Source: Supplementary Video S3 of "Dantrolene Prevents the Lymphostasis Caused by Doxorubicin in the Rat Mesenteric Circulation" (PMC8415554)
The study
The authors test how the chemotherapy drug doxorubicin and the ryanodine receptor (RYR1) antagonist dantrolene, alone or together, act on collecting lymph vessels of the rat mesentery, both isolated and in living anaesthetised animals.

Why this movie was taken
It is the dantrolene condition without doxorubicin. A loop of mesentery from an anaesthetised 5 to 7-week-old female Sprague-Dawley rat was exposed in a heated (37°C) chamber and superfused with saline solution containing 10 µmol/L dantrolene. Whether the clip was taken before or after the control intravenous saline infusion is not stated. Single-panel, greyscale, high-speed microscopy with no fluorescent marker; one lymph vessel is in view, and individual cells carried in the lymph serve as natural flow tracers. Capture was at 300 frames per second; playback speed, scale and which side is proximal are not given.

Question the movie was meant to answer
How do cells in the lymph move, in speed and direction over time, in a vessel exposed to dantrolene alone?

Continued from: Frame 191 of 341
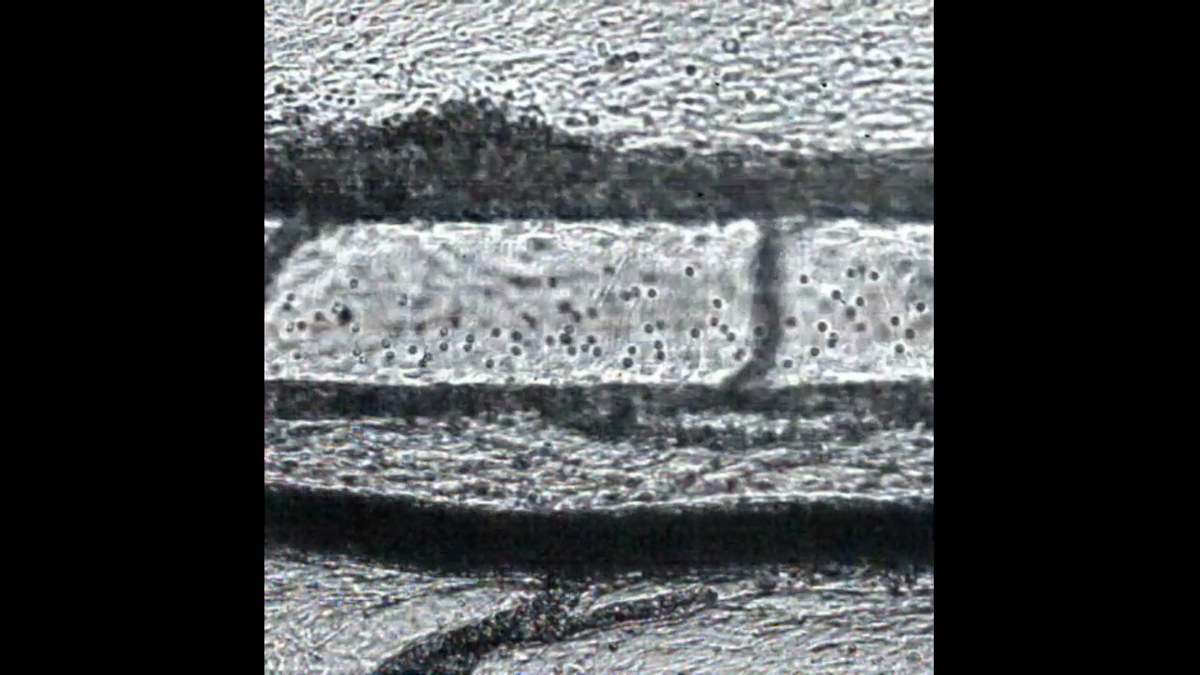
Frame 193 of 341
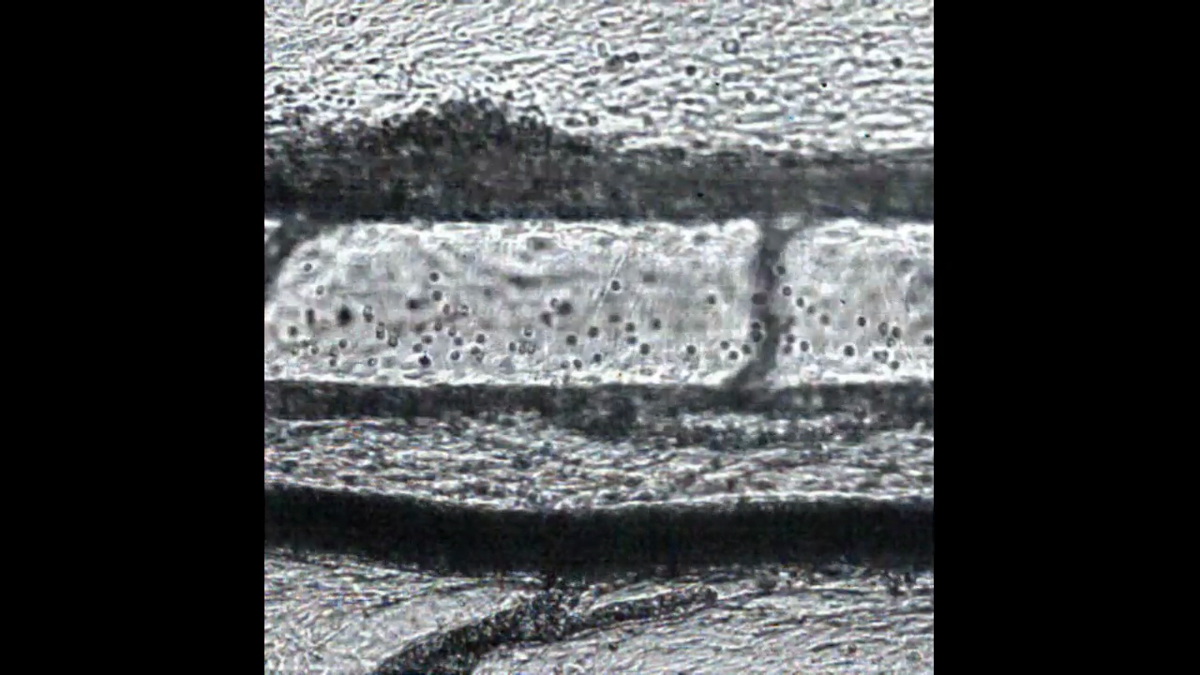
Lymph is probably in a very fast forward surge. No single cell can be paired with confidence, but aligning the whole mid-lumen population gives steps of about twenty cell diameters per frame, the largest so far. The fit is only slightly better than chance, so the size is tentative, while no alignment points to backflow.

As this happens, the flanking vessels move apart and the bright band widens by up to about 2%, the clearest change in width so far. Lymph pushed in from elsewhere, by a contracting segment upstream or by tissue movement, would both speed the cells and distend this stretch. A local contraction would do the opposite. The whole mesentery also shifts here, so part of the widening could be movement in depth.

Several cells show against the strand without piling up, again favouring a crossing vessel. Its end near the less crowded side looks forked, perhaps as its red-cell content changes, but that is a guess. The dark clump upstream stays fixed. Three frames say nothing about dantrolene's effect on pumping.

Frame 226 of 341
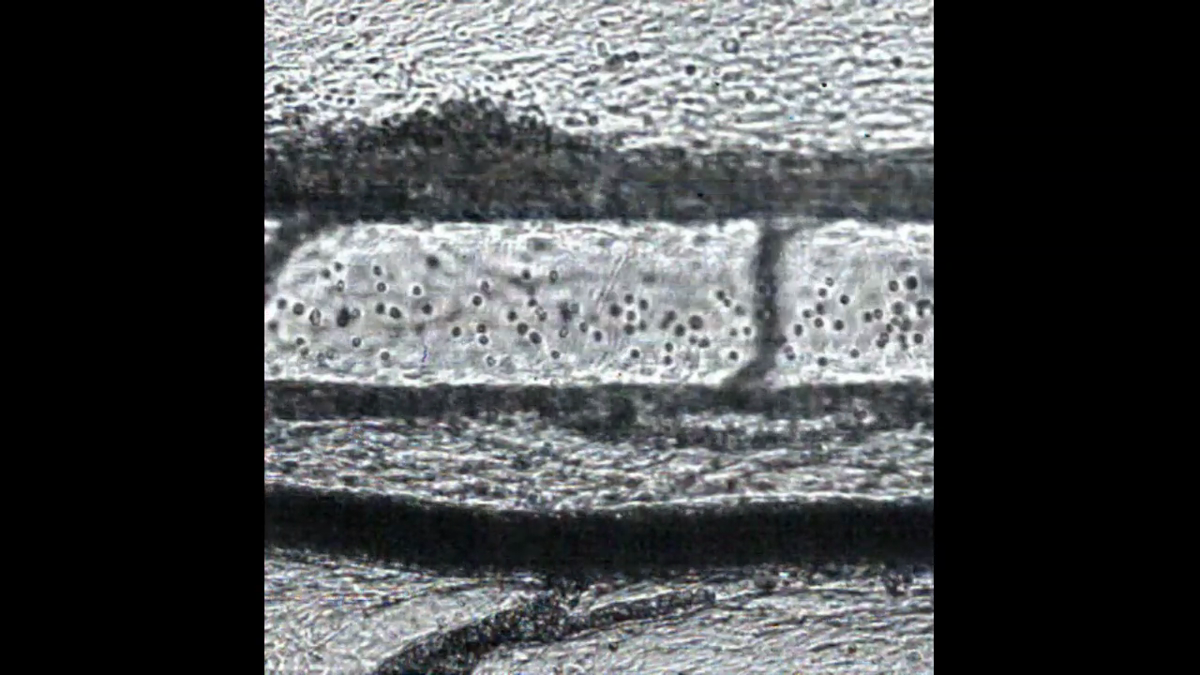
Lymph flows forward in one long, strong run, the fastest stretch yet, and then brakes. The opening surge fades to perhaps five cell diameters per frame, speed builds again to about fifteen, and then it drops within two frames to about three. Individual matches are weak during the fast part but firm at the end, where lymph alternates between small and larger steps and once almost stands still. No reversal is evident.

At these speeds the lymph in view is renewed every few frames, so one batch cannot be followed across this interval. The supply nevertheless changes: the lymph becomes denser and its cells occupy more of mid-lumen, suggesting differently loaded lymph from upstream.

The bright band stays slightly wide throughout the fast run, by about 1%, and narrows as flow slows. Filling pressure from outside this segment explains both together. A run spanning more than one probable breathing beat hints at a slower drive as well, perhaps pumping in neighbouring segments.

The fixed clump is unchanged, and no cells accumulate at the strand. Its forked end fades and partly returns, so branch filling is a weak guess. Dantrolene's effect on pumping is still not shown.

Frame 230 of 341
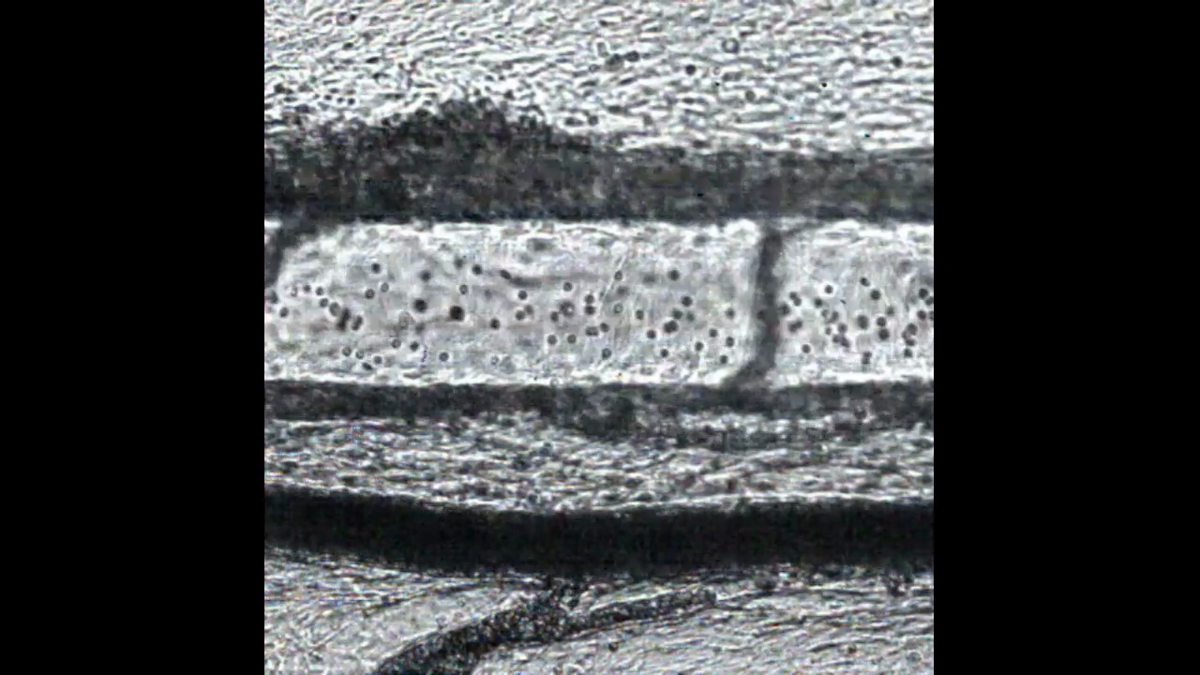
Lymph goes from almost standing still to a brisk forward run. With only short gaps, the same cells can be followed throughout. Those in mid-lumen advance about half a cell diameter, then three to four, with up to five or six in one step. Cells along the crowded wall rise from a fraction of a diameter to only one or one and a half, so the velocity profile stays laminar as flow quickens. No cell reverses.

The initial pause is real, because red cells in the neighbouring vessels keep changing during it. In a vessel this narrow viscosity dominates, so lymph follows its driving pressure almost at once and can start and stop with each heartbeat or breath. If breathing sets the regular pulses, these steps correspond to about 0.3 to 1 mm/s, an ordinary speed for a vessel of this size.

The bright band changes little and the strand and fixed clump hold position, so the drive probably still comes from elsewhere. Brisk flow is possible in dantrolene, but its effect on pumping remains untested here.

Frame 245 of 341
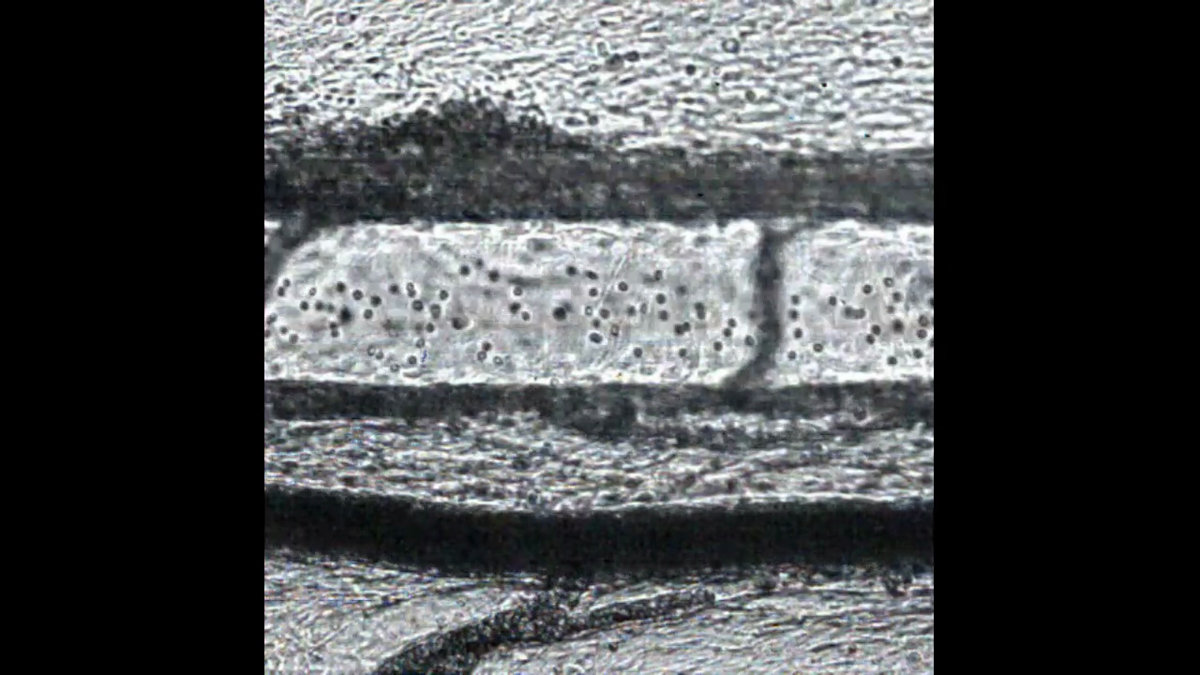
Lymph ends its surge, reverses, hovers and then moves on, while the bright band changes width by only about 1%. Mid-lumen cells make one last leap of about eight cell diameters, stand still for a frame, and retreat about six over the next three frames. They then creep forward by a diameter or less at a time, with still frames between, and in the last step advance more than three. Slower-moving neighbours shift less, and near-wall cells least. Net movement is forward.

The reversal is real: the lymph cells regain nearly the same arrangement, as smooth laminar backflow allows, but the red cells around them do not. It arrives about one rhythmic beat after flow last dropped sharply, in step with a shift of the surrounding mesentery, so the pressure gradient probably flips with breathing. The small alternating steps that follow again look like the heartbeat.

Backflow of a few cell diameters need not mean a leaking valve, because lymph can shuttle within the space between valves. No valve is visible, and no dantrolene effect can be inferred.

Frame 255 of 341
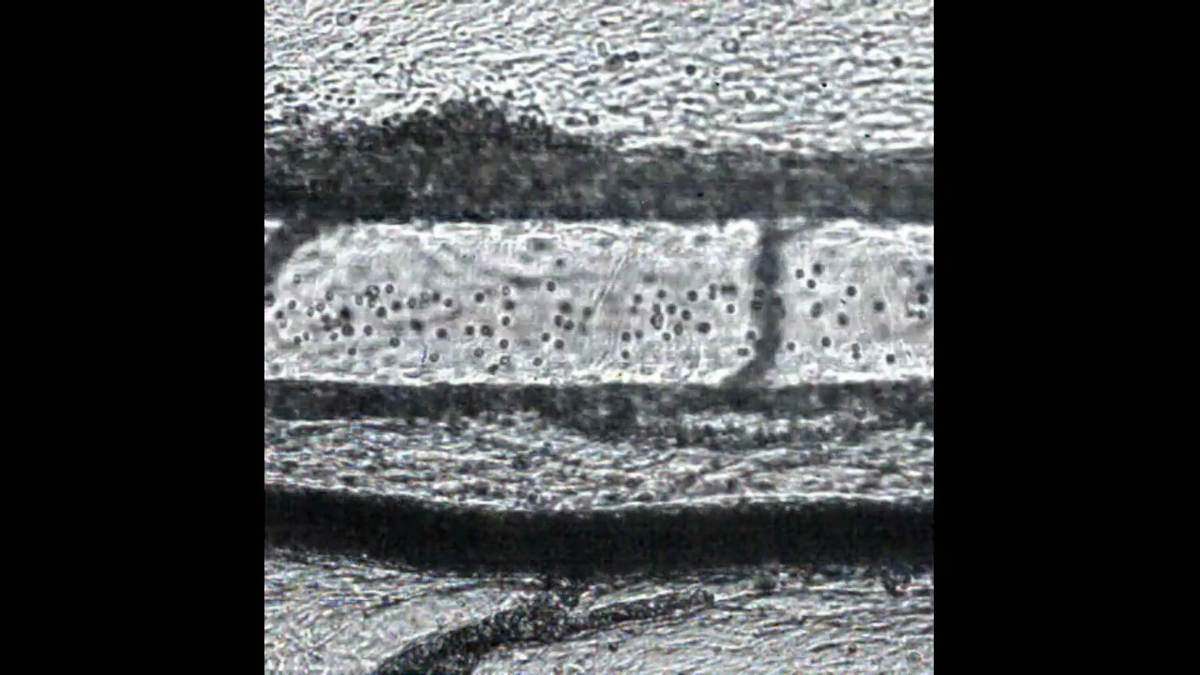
Lymph moves forward, almost stops, then runs on faster, with no clear reversal. Mid-lumen cells advance about three cell diameters per frame, then rock by less than half a diameter for four frames, then step about four, eight and probably more than twelve. Near-wall cells cover much less. The steadily growing steps show acceleration, not a single jump over missing frames.

The stop is also real, because red cells in the flanking vessels keep changing while lymph stands still. Lymph in so narrow a vessel has almost no inertia, so it stops as soon as the pressures at its two ends balance. The bright band is slightly narrowed during the stop, by 1 to 2 cell-diameter tenths in most places, and begins to widen as the run starts. That order fits filling by pressure from elsewhere better than local contraction, though the tissue also shifts in depth.

A crowded batch arrives upstream as sparser lymph lies beyond the strand. The dark clump stays fixed. Forward transport is secure, but no dantrolene effect can be read here.

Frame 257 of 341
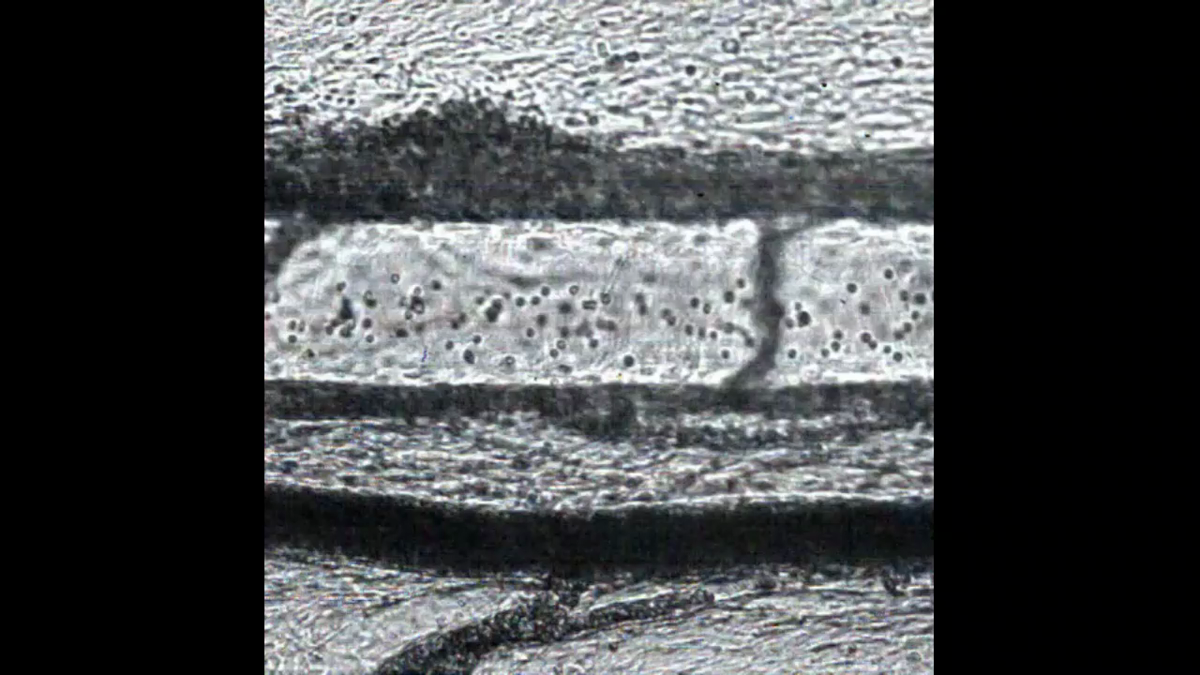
Lymph is probably still running forward at about the speed reached at the end of the last interval. Aligning the whole mid-lumen population suggests roughly twelve cell diameters per frame, though the fit here is no better than chance. A denser group upstream of the strand gives way to a similar one just beyond it in one step, which supports a large movement over a small one. Cells near the crowded wall seem to advance much less, as laminar drag predicts. A brief reversal cannot be excluded from these frames alone, but nothing suggests one.

The bright band is widening as this fast flow arrives, again as if lymph were being pushed in from outside the segment and not expelled by it.

Passing cells alter the fixed clump's outline without shifting it, and none pile up at the strand. A few cells near the strand form a crooked line, probably neighbours drawn together by shear. Three frames cannot show dantrolene's effect on pumping.

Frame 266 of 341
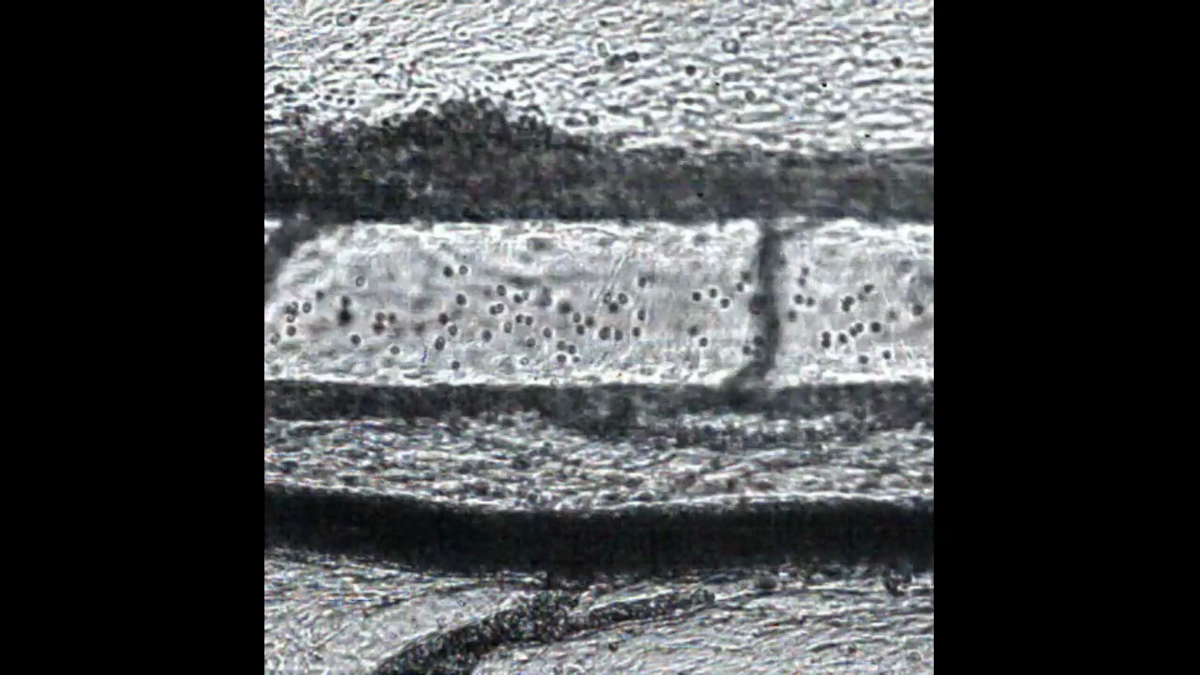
Lymph completes its fast forward run and then slips backward. Most of this interval is strong forward flow, about eleven to thirteen cell diameters per frame in mid-lumen, best supported near the middle of the run. It eases for one frame and then reverses: over the last three frame intervals mid-lumen cells retreat three to four diameters, and those along the crowded wall only one or two. Three cells bunched just upstream of the strand spread apart as they go back, reflecting laminar shear between lanes and depths. The strand and fixed clump stay still, so tissue movement cannot explain it.

This is true backflow of the lymph, since the blood around it keeps changing pattern. It comes about two beats of the regular rhythm after the previous reversal, with the same abrupt switch from forward surge to backflow. A breath that briefly raises pressure downstream, or drops it upstream, would do this.

The bright band stays wide, so local contraction is not driving it. No valve is visible, so neither valve leakage nor a dantrolene effect follows.

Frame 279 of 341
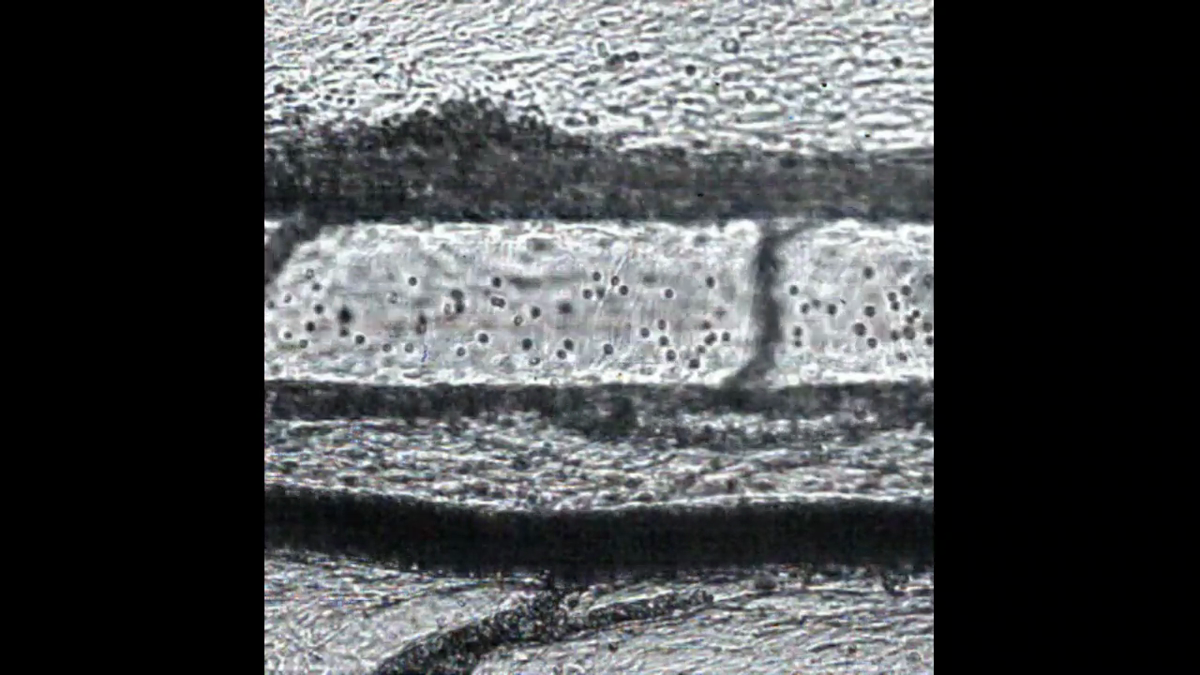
Lymph recovers from backflow and builds into a sustained forward run. The three cells that had spread apart gather again just upstream of the strand: the faster ones advance about four cell diameters in two frames, while those nearer the crowded wall move about one. Such retracing is what reversible laminar flow does, and the blood in neighbouring vessels shows a new pattern meanwhile.

The trio then probably passes the strand, and batches keep arriving from upstream. Mid-lumen speed climbs unevenly from about two to eight or nine diameters per frame by the end, with near-wall cells covering far less and no reversal. This gradual rise after an abrupt switch gives each beat a sawtooth form: slow build-up, crest, sudden collapse. Cells show against the strand as they pass.

The bright band is slightly wide for much of the run and the dark clump remains fixed, so pressure from elsewhere probably drives it. Forward transport in dantrolene is secure; normal pumping is not shown.

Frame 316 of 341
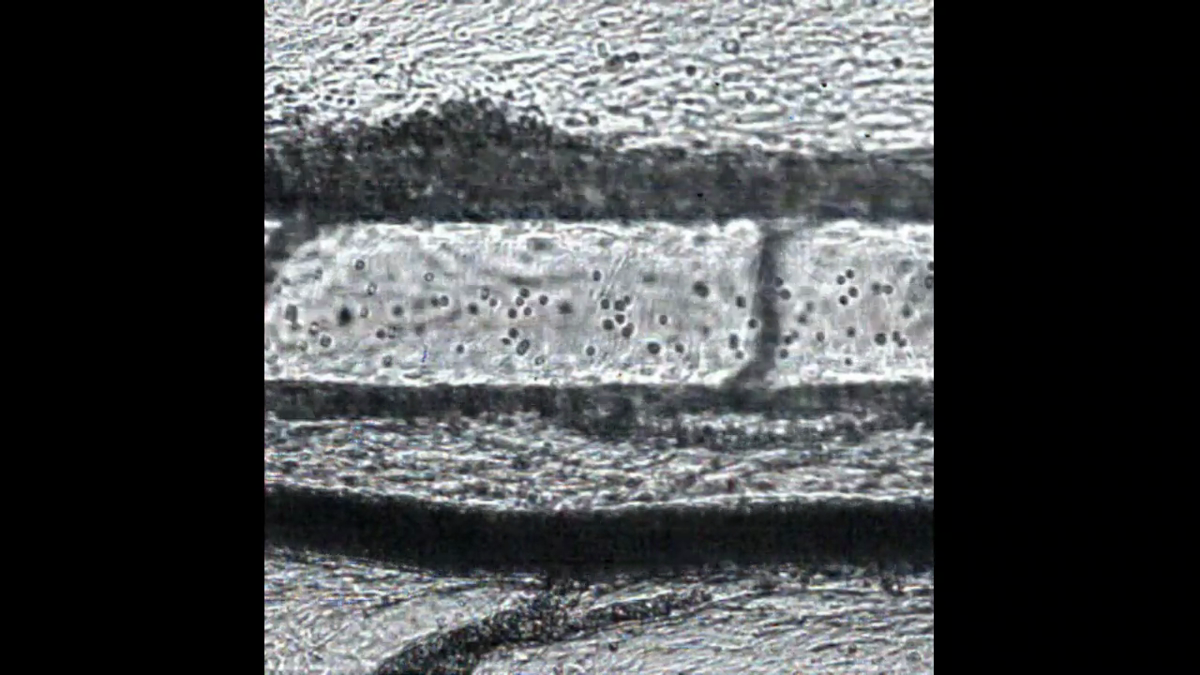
Lymph stops and reverses repeatedly in this interval. Its forward run collapses into a step back of about two cell diameters, and then it hovers for some ten frames, including another two-diameter slip. It advances three to four diameters per frame, reverses by about five in two frames, and builds up again to about nine diameters per frame. That crest collapses too, into the longest sustained backflow since the first slow swing: roughly twelve diameters over five frames, still under way at the end. Near-wall cells move the same way but much less.

The three main reversals start about 16 frames apart, matching the earlier rhythm and the shifting mesentery, so breathing is the likely source. Lymph cells retrace their arrangement during the hover while red cells nearby do not, so this is genuine flow.

Forward and backward movement are closer to balance here than before, probably because the slower driving pressure is weak at this time. The partial strand at the upstream end fades into fragments, perhaps as red-cell content changes in a small blood vessel. The bright band changes width by less than 1%, so no local contraction is seen.

